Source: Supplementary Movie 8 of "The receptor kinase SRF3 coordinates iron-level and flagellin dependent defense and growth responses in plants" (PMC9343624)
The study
The authors work on Arabidopsis thaliana seedlings and ask how roots respond to low iron and to flg22, a peptide from bacterial flagellin used to mimic the presence of bacteria, and what the receptor kinase SRF3 does in these responses.

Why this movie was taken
It is the wild-type (WT, Col-0) part of a live comparison of roots in two peptides; a separate movie shows an srf3 mutant. Five-day-old seedlings were moved (transfer took about 45–60 s) into a chamber with iron-sufficient medium containing flg20 (left panel, the comparison peptide) or flg22 (right panel), each at 1 µM. One root is shown per panel, root tip towards the bottom. Transmitted-light brightfield, 2x objective, greyscale; there is no fluorescent marker. One image every 5 min for 12 h (145 frames); the printed clock runs from 0 to 720 min. No scale bar is given.

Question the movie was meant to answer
How does root growth over 12 h compare between wild-type seedlings in flg20 and in flg22, and if there is a difference, when does it appear?

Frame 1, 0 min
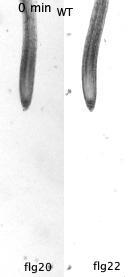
Each seedling's primary root grows from its tip. Stem cells and dividing cells in the meristem, sheathed by the root cap, supply new cells. These then lengthen rapidly in the elongation zone as turgor stretches loosened walls, driving the tip forward, before they mature further up. Tip advance therefore reports mainly elongation over minutes to hours, with cell production mattering more over longer periods.

The experiment asks whether sensing bacteria slows this growth. In other work, flg22 binds the receptor kinase FLS2, which recruits BAK1 and triggers calcium influx, reactive oxygen production and MAP kinase signalling within minutes; prolonged exposure inhibits root growth. The shorter flg20 serves as the comparison peptide. Iron is sufficient, so starvation should not be limiting growth.

At clock zero both roots look intact and alike, with smooth flanks, tapered tips at nearly the same level and no obvious root hairs along the visible stretch. The dark apex is probably the cap and youngest, densely packed cells, which absorb and scatter more light. Peptide contact began during or just after transfer, so receptor signalling may already be under way, but brightfield cannot show it, and one frame gives no growth rate.

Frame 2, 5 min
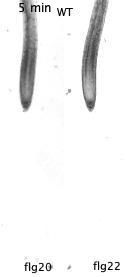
Neither root tip has advanced measurably in these first 5 min, so the movie does not yet show a growth difference between flg20 and flg22. Both apices sit essentially where they were, and the flanks and curvature are unchanged, with no sign of collapse or swelling. The paler flg20 background is a change in illumination or contrast, so the slightly altered tone of that root is not evidence of a tissue response.

A freely elongating Arabidopsis root of this age would typically add only around 10–20 µm in 5 min, roughly a tenth of its own width, which is close to what this image can resolve. Handling and a change of medium can also briefly check elongation, and that may be holding both roots back. In the flg22 root, FLS2 signalling has probably begun, since calcium and reactive oxygen responses start within minutes in other work, but a growth effect cannot be separated from transfer recovery yet.

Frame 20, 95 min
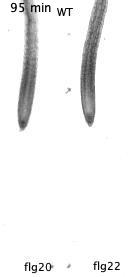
Both roots have resumed elongation, and the flg22 root has gained less length. Since 5 min the flg20 tip has advanced about 1.3 root widths and the flg22 tip about one, roughly three-quarters as far. Both moved least in the first 15 min, consistent with brief recovery from transfer. Much of the gap opens between 25 and 60 min, when the flg20 root surges to about 1.1 root widths per hour before settling near 0.8. The flg22 root stays near 0.65–0.7 throughout: it misses the surge rather than slowing down.

This timing points to cell expansion rather than fewer divisions, because losing new cells would take hours to affect tip advance this much. FLS2 signalling could be holding back elongating cells, perhaps through apoplastic alkalinisation, which opposes acid-driven wall loosening, or through oxidative wall stiffening; neither is visible here. The surge may equally be a rebound from transfer in one seedling, and tissue nearly six widths behind the flg20 tip also shifts forward, so settling of the root could add to it. The flg22 root keeps its taper and smooth flanks, which argues against gross injury.

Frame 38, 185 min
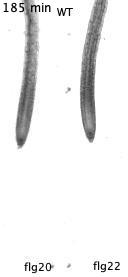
Both roots are elongating steadily, and their rates have drawn closer. Over these 90 min the flg20 tip advances about 1.2 root widths, slower than in the previous interval, and the flg22 tip about 1.1, roughly nine-tenths as far. The convergence comes from both sides: the flg20 root has settled after its early surge, while the flg22 root has gained only slightly. The lag therefore still widens, but slowly.

This fits an early phase in which transfer recovery and peptide responses overlap. If flg22 caused part of the lag, the first signalling burst may be fading; in leaf cells FLS2 is carried into endosomes about an hour after flg22 (PMC3873229). Nothing here shows that in these roots.

In both roots tissue is carried forward with the tip until about six root widths behind it, where it comes to rest as cells finish elongating, so the flg22 growth zone is as long as the flg20 one. Small bumps on the older flg20 flanks are probably root hairs starting to form as epidermal cells mature; the flg22 flanks remain smoother.

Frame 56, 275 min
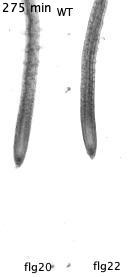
Both roots keep elongating without a pause, and the flg22 root still trails. Over these 90 min the flg20 tip advances about 1.3 root widths and the flg22 tip about 1.1, some 85% as far, so the lag grows slowly. The flg22 root holds its previous rate while the flg20 root speeds up a little. A mild continuing restraint on cell expansion by FLS2 signalling would fit, but so would two seedlings with different natural growth rates.

In the flg20 root, epidermal cells are now clearly making root hairs: the earlier flank bumps have lengthened into short projections, and new ones have appeared closer to the tip. The older hairs barely move while the apex advances, showing that their cells have stopped elongating and growth is confined to the region nearer the tip. The flg22 flanks carry at most slight bumps, although tissue just as far from its apex as the flg20 hairs is in view. Hair outgrowth therefore lags in this root, whether because of flg22 or because the two seedlings started at different stages.

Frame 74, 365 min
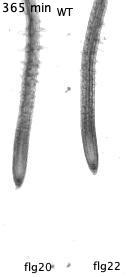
The gap is widening faster, mainly because the flg20 root is speeding up while the flg22 root holds its rate. Over these 90 min the flg20 tip advances about 1.4 root widths, up from about 1.3, and the flg22 tip about one, close to its previous advance and roughly three-quarters as far. The flg22 root is thus still expanding steadily but not sharing the acceleration. Transfer recovery is now an unlikely explanation for the gap, although natural variation between two seedlings remains possible. Continued FLS2 signalling may keep wall loosening in elongating cells below its potential; after six hours, reduced cell supply from the meristem could also contribute, but divisions cannot be seen here.

Epidermal cells in the flg22 root are now making hairs too: short projections have emerged along its older flanks. Hair initiation is therefore not blocked. The flg20 hairs are longer, and new bumps arise closer to its advancing tip, so its maturation zone is following the growing apex. Whether flg22 delays hair formation remains uncertain, because the two roots may have begun at different stages.

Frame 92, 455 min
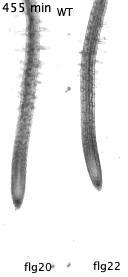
The flg22 root keeps elongating at a steady, lower rate. Over these 90 min the flg20 tip advances about 1.4 root widths and the flg22 tip, measured along its slightly oblique path, about 1.1, roughly four-fifths as far. The difference has persisted without deepening, since the flg22 root has if anything gained slightly. This suggests a partial, lasting limit on cell expansion, probably through continued FLS2 signalling, though two seedlings may simply differ.

Epidermal cells in the flg22 root are extending hairs on both flanks, yet the hair nearest its tip remains further from the apex than in the flg20 root, about eight root widths against six and a half to seven, where new bumps keep forming closer behind the tip. If flg22 were making cells stop elongating and mature early, hairs should instead arise nearer the apex. Tissue also comes to rest at a similar distance, about five widths, behind both tips. The slower growth therefore shows no sign of premature maturation yet, and hair initiation may be somewhat delayed. The intact taper still argues against injury.

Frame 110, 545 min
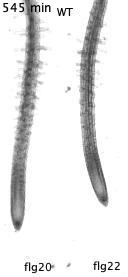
The flg22 root is still elongating more slowly than the flg20 root, and the ratio is almost unchanged. Over these 90 min the flg20 tip advances about 1.4 root widths and the flg22 tip about 1.1 along its oblique path, again nearly four-fifths as far, both at an even pace. Nine hours in, the flg22 meristem and elongation zone therefore still sustain growth. A partial limit on cell expansion fits better than progressive meristem exhaustion, which should make tip advance fall, although seedling variation remains possible.

Epidermal cells in the flg22 root have lengthened their existing hairs and begun small bumps well below them, so the hair-forming zone has moved toward the apex faster than the tip has advanced. Its distance from the tip now approaches that in the flg20 root, where new bumps also continue to form. The older end of the flg22 growth zone is drawing in too: tissue four to five widths behind the tip moves forward more slowly than in the previous interval, while the flg20 zone is unchanged. Cells in the flg22 root are probably completing elongation and maturing a little closer to the tip.

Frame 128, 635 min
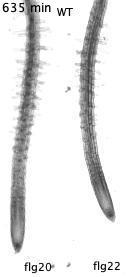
The flg22 root still elongates steadily at its lower rate, while the flg20 root has reached its fastest pace. Over these 90 min the flg20 tip advances about 1.5 root widths, the end of a gradual climb from about 1.2 in the third hour, while the flg22 tip adds about 1.1 along its oblique path, roughly three-quarters as far. FLS2 signalling may therefore be preventing a gradual rise in growth rate rather than driving growth down, perhaps by limiting wall loosening or the number of cells entering elongation. The flg22 growth zone has also shortened further: tissue four widths behind its tip now moves at little more than a third of tip speed, against over two-fifths in the flg20 root, so cells stop elongating nearer the apex. Two seedlings cannot separate a peptide effect from natural variation.

In the flg20 root, epidermal cells keep starting hairs behind the advancing tip, and older hairs form long projections. In the flg22 root, new bumps now sit at a similar distance from the apex. Most of its hairs are short, but they are also young: flg20 hairs that emerged at about the same time are of similar length. Nothing here requires slower hair tip growth in flg22.

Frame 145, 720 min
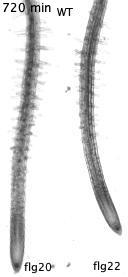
The flg22 root ends the 12 h still elongating at its steady, lower rate. In these last 85 min the flg20 tip advances about 1.3 root widths and the flg22 tip about one along its path, again roughly three-quarters as far. The flg20 root eases only slightly from its fastest pace. Summed over the movie, the flg22 root has grown about four-fifths as far: a small gap in the first hour, a near match in the third, then a clear deficit from about five hours, built mostly by flg20 acceleration that the flg22 root lacked. That suits a partial, sustained limit on cell expansion rather than arrest or injury, though one root per peptide cannot prove that FLS2 imposed it.

The flg22 growth zone is now visibly shorter, with tissue almost at rest five widths behind the tip. The root also curves further, its tip turning another 4°, so its two flanks are elongating unequally; the cause is unclear. Existing hairs lengthen modestly in both roots. In flg22, hairs also emerge nearer the apex, so the hairless stretch keeps about the same length; in flg20 no clear new bump forms below the last ones, and that stretch lengthens a little.

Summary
Each root grows as meristem cells enter the elongation zone, where turgor stretches loosened walls, and then stop lengthening and mature. Both roots barely moved for the first 15 min, consistent with brief transfer recovery, then elongated without an evident pause to 720 min. The flg20 tip advanced about 11 root widths and the flg22 tip about 8.5 along its curved path. The flg20 root surged at 25–45 min, settled, then accelerated gradually from about 0.8 root widths per hour in the third hour to nearly one after nine hours. The flg22 root lacked both rises and held 0.7–0.75 from about 95 min on. From about 455 min its growth zone also shortened at the older end, from about five and a half to under five root widths, while the flg20 zone stayed constant. Epidermal cells formed root hairs behind both tips, clearly by 275 min in flg20 and 365 min in flg22. Intact tapers and continued growth argue against gross injury or arrest. FLS2 signalling, known from other work to bind flg22, probably restrains cell expansion; reduced cell supply may contribute later. Neither process was visible.

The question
The movie answers this partly. The flg22 root grew about 20% less than the flg20 root over 12 h, mainly by failing to speed up rather than by slowing. A small gap opens between 25 and 60 min; the rates nearly match at 95–185 min; a clear deficit appears between 275 and 365 min and persists at 75–80% of the flg20 rate to the end. The early gap is less secure, because the flg20 surge may be a rebound from transfer. In the companion srf3 movie a similar early gap is followed by catch-up, and that flg22 root ends slightly ahead, so the late deficit is what separates these two pairs. Seedlings vary widely, however: a wild-type root in iron-sufficient medium in another movie of the set advanced about 14 widths. With one root per peptide and no pre-treatment rate, this movie cannot show that flg22 caused the difference, or what SRF3 contributes.

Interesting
First, the difference between the roots comes in two phases: an early gap, near convergence, then a lasting deficit. Rapid wall or pH effects might precede slower changes in cell supply. Confidence is low to moderate; track many roots before and after treatment, with apoplastic pH and cell-division reporters, including *fls2* mutants.

Second, the flg22 growth zone shortened while hairs began forming nearer the tip than before, as if cells ended elongation and matured earlier along the root. Its hairs appeared later, but hairs of similar age had similar lengths in both roots. Other work found ectopic auxin response in the epidermis after 72 h of flg22 (PMC4246182), one possible cause. Confidence is low to moderate; measure tissue velocity and epidermal cell length along many roots.

Third, the flg22 tip turned progressively, from about 5° at 185 min to 23° at 720 min, while the flg20 tip became nearly straight along its path. Unequal flank elongation is certain, but a link to flg22 is doubtful: the srf3 root in flg22 bends too, yet so does the untreated wild-type root. Gravity, touch or natural waving could explain it. Compare many vertically imaged roots with an auxin-response reporter.

